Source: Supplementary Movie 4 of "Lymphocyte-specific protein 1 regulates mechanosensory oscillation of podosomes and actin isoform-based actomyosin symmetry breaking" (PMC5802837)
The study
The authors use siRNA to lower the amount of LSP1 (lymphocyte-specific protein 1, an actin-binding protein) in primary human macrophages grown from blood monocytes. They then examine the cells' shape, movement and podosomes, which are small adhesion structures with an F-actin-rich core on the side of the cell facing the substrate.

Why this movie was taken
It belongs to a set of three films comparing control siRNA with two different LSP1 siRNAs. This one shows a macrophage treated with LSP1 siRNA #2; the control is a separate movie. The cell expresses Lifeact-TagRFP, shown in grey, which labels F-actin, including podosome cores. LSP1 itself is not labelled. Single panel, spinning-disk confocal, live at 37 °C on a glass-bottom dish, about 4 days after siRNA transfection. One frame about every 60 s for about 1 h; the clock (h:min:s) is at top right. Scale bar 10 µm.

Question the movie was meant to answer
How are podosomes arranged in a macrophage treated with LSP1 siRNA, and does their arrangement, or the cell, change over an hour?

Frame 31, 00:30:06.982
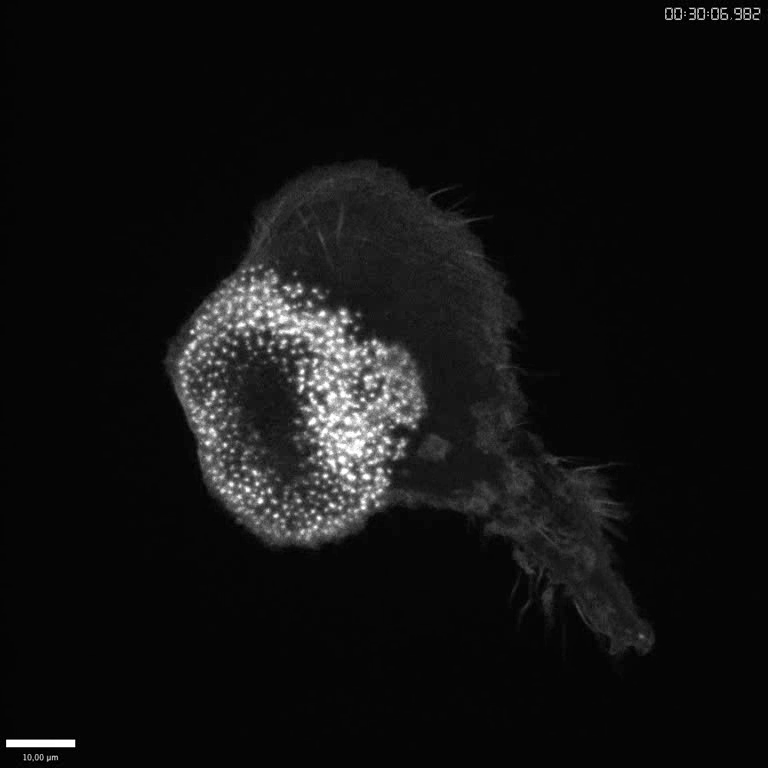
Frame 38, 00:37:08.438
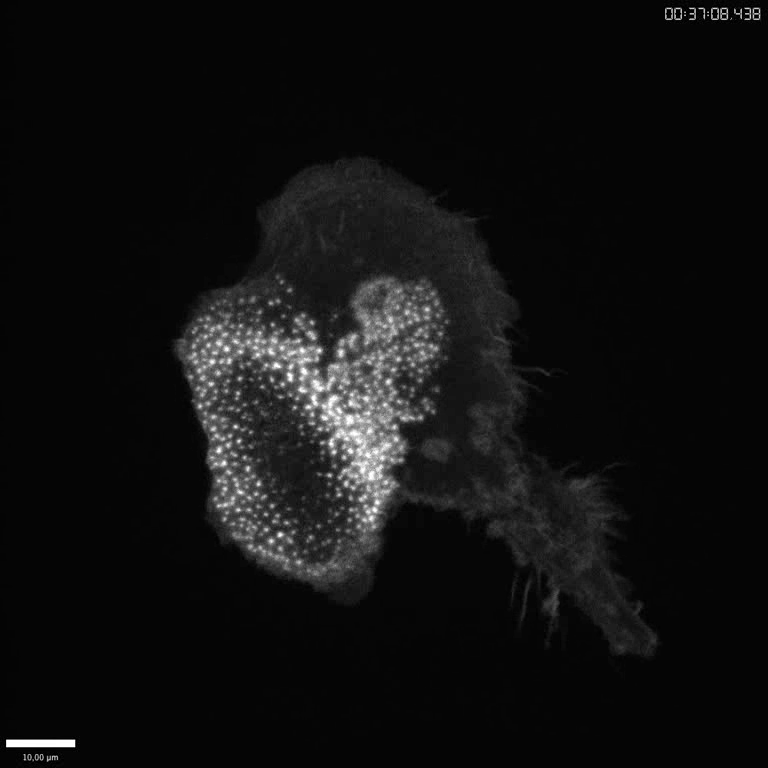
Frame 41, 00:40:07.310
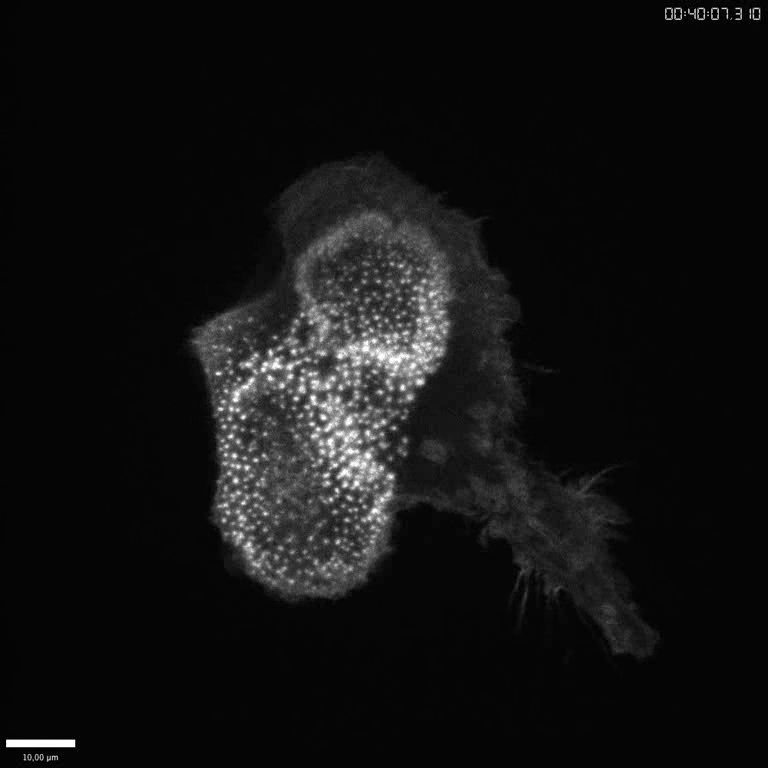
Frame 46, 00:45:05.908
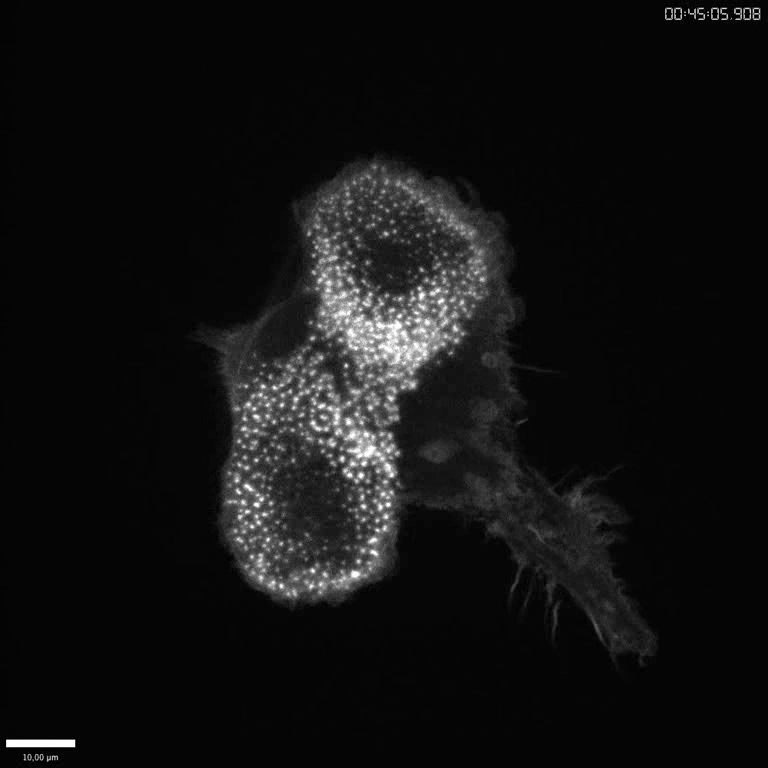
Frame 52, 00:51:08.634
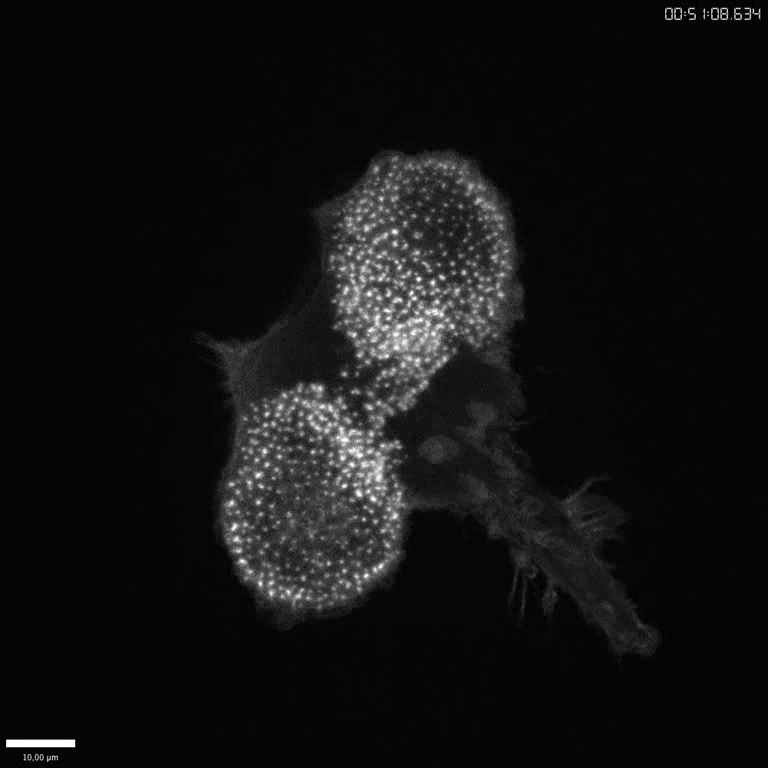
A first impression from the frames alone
A single closed actin ring expands and lays down a whole new podosome field. Seen: a ring-like F-actin bud at the bulge tip (frame 38) widens to over 20 µm by frame 41. Its diffuse rim advances at about 3 µm/min, and well-spaced discrete cores appear behind it. The rim moves into bare cortex, and on one side the ring also takes in ground that the bulge already occupied, so it may rewrite existing podosomes as well as found new ones. The cell edge had already spread, so this is not simply adhesion filling in behind a protrusion. Known from other work: circular actin waves and podosome turnover both depend on Arp2/3-driven polymerisation. Inferred: a travelling wave can act as the assembly front for podosomes, linking two structures usually treated separately. One cell cannot tie this to LSP1 loss.

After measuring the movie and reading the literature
Advancing actin front repopulates macrophage with podosomes
In one macrophage depleted of the protein LSP1, a smooth band of actin swept about 3 µm per minute across an area already covered by cell but empty of podosomes, and a new field of stationary podosomes appeared behind it.

What cannot be tested comes first: one actin marker, one frame per minute, no inhibitor, and control cells with almost no bare cortex. Cause, molecular identity and any link to LSP1 are open.

Podosomes are dot-like actin adhesions. In this LSP1-depleted macrophage, one shoulder of the cell lost its podosomes during the first half hour but stayed spread. How was it repopulated?

The observation holds. A small ring appears at the tip of a podosome bulge in frame 38 and is about 22 µm wide by frame 41. On the bare side its front moves at 2.9 µm per frame (about a minute) through frame 42, then slows. The ground ahead is cell, not empty glass (28.9 against 5.0). The rim is smooth on arrival (contrast ratio 0.09) and the same ground is granular three frames later (0.16-0.20). Core number above the bulge rises from 116 to 289 in six frames. Cores behind the rim stay put: 75-81% are re-found in place from frame 41 on, chance is 20-26%, and radial displacement is about zero. So this is assembly, not transport.

Several results limit the reading. The smooth rim is an arc; other sides are dense podosomes. Peaks are detected in the rim too, and core sites are already somewhat brighter at arrival, so young cores may sit inside it. Survival of old podosomes under the ring is slightly low, but was before the ring as well; 'rewriting' is unsupported. About four fronts founded fields on bare cortex, in 2 of 2 knockdown cells, but only this one had a clearly smooth rim. The siRNA #1 front moved at 2.0-3.5 µm/min, with weaker smooth-to-granular change.

The best reading, at about 0.55, is a ventral actin front followed by podosome assembly. Its speed resembles macrophage rings, osteoclast actin flow and adhesive waves. The main rival, at about one third, is ordinary cluster edge growth with unresolved young cores.

The source paper quantifies cluster movement and podosome lifetime (Fig. 2); in the passages read I found no rings, rims or fronts. One consequence: some 'cluster velocity' may be new founding. The nearest paper opened, a review, describes expanding macrophage actin rings and proposes that waves build osteoclast podosome structures; rosettes expanding as actin waves are published in cancer cells. What is left as new is one measured macrophage event in which the front precedes a lasting, stationary podosome field.

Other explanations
1) Ordinary edge growth of a podosome cluster, with unresolved young cores or the podosomes' own F-actin cloud making the rim look smooth. For: fronts start at the cluster; in 3 of 4 events cores lie near the edge or the margin is already granular; peaks are detected in the rim; core sites brighter at arrival. Against: a 2-3 µm smooth band with ratio 0.09 in the main event. About 0.33, and it grades into the main explanation.
2) Existing cores carried outward. Against: radial displacement about 0, 75-81% re-found in place, number rises. About 0.02.
3) Dorsal ruffle, fold or macropinocytic ring. For: circular shape, single optical plane. Against: same plane as the cores and a lasting field left behind. Not tested with a dorsal slice. About 0.05.
4) Raised membrane returning to the glass. Against: cortex ahead visible in the same plane (28.9 vs 5.0). No contact imaging. About 0.05.
5) Focus alternation or drift: affects field centres only, not a front moving across five frames. Below 0.01.
6) Effect of LSP1 loss: a separate question, untested; 2 of 2 knockdown cells show fronts, but the control offers no bare cortex.

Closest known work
NEAREST: PMC12111861 (opened by keyword: 28, 35), review. Circular ventral actin rings in macrophages on frustrated phagocytosis, about 10 µm, expanding at 2.4 µm/min; hypothesis that actin waves give rise to the osteoclast sealing zone. Same: cell family, geometry, speed, wave-to-podosome-structure idea. Left as new: one measured event, without an IgG target, in which a front is followed by a lasting field of stationary podosomes.
PMC5979552 (opened: 37), review: Arp2/3-dependent actin flow in osteoclast podosome patterns, independent of core turnover; waves proposed to drive pattern transitions.
PMC4370635 (opened: 36): podosome-rosette-like structures in ARF6-activated breast cancer cells expand as F-actin/Arp2/3 waves, then disassemble in minutes; no lasting field in the passages read.
PMC3206032 (opened: 29): ventral F-actin waves followed by stationary integrin adhesions, explicitly distinct from podosomes.
PMC5765046 (opened: 26): rosettes arise de novo or by fission.
PMC11933580 (opened: 30): PIP3-Cdc42 at single podosomes; no front.
PMC10202956, PMC5062568 (abstracts only: 17, 33): waves and flow among existing podosomes.
Leads from memory, not tested: osteoclast podosome rings expanding by new podosomes at their outer edge; podosome growth at macrophage leading lamellae. A last search was refused.

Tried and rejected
Cores carried outward: rejected. Ring overwriting old podosomes: survival slightly lower under the ring in 4 of 4 frame pairs, but equally lower before the ring, so unsupported. Filling behind a protruding edge: rejected, ground ahead already cell-covered. Drift and repeated frames: rejected. Dark field centre as core clearance: rejected, it alternates between frames. Core density as proof of a core-free rim: dropped, the detector finds peaks in the rim. Control as a true negative: rejected, no bare cortex; the detector found no step above 8 µm2 there (35 µm2 in total), against 423 and 526 µm2 in the knockdown movies, but thresholds differed by movie. My first siRNA #1 speed (3.1-3.5) used hand-picked windows; replaced by 2.0-3.5 over near-common windows.

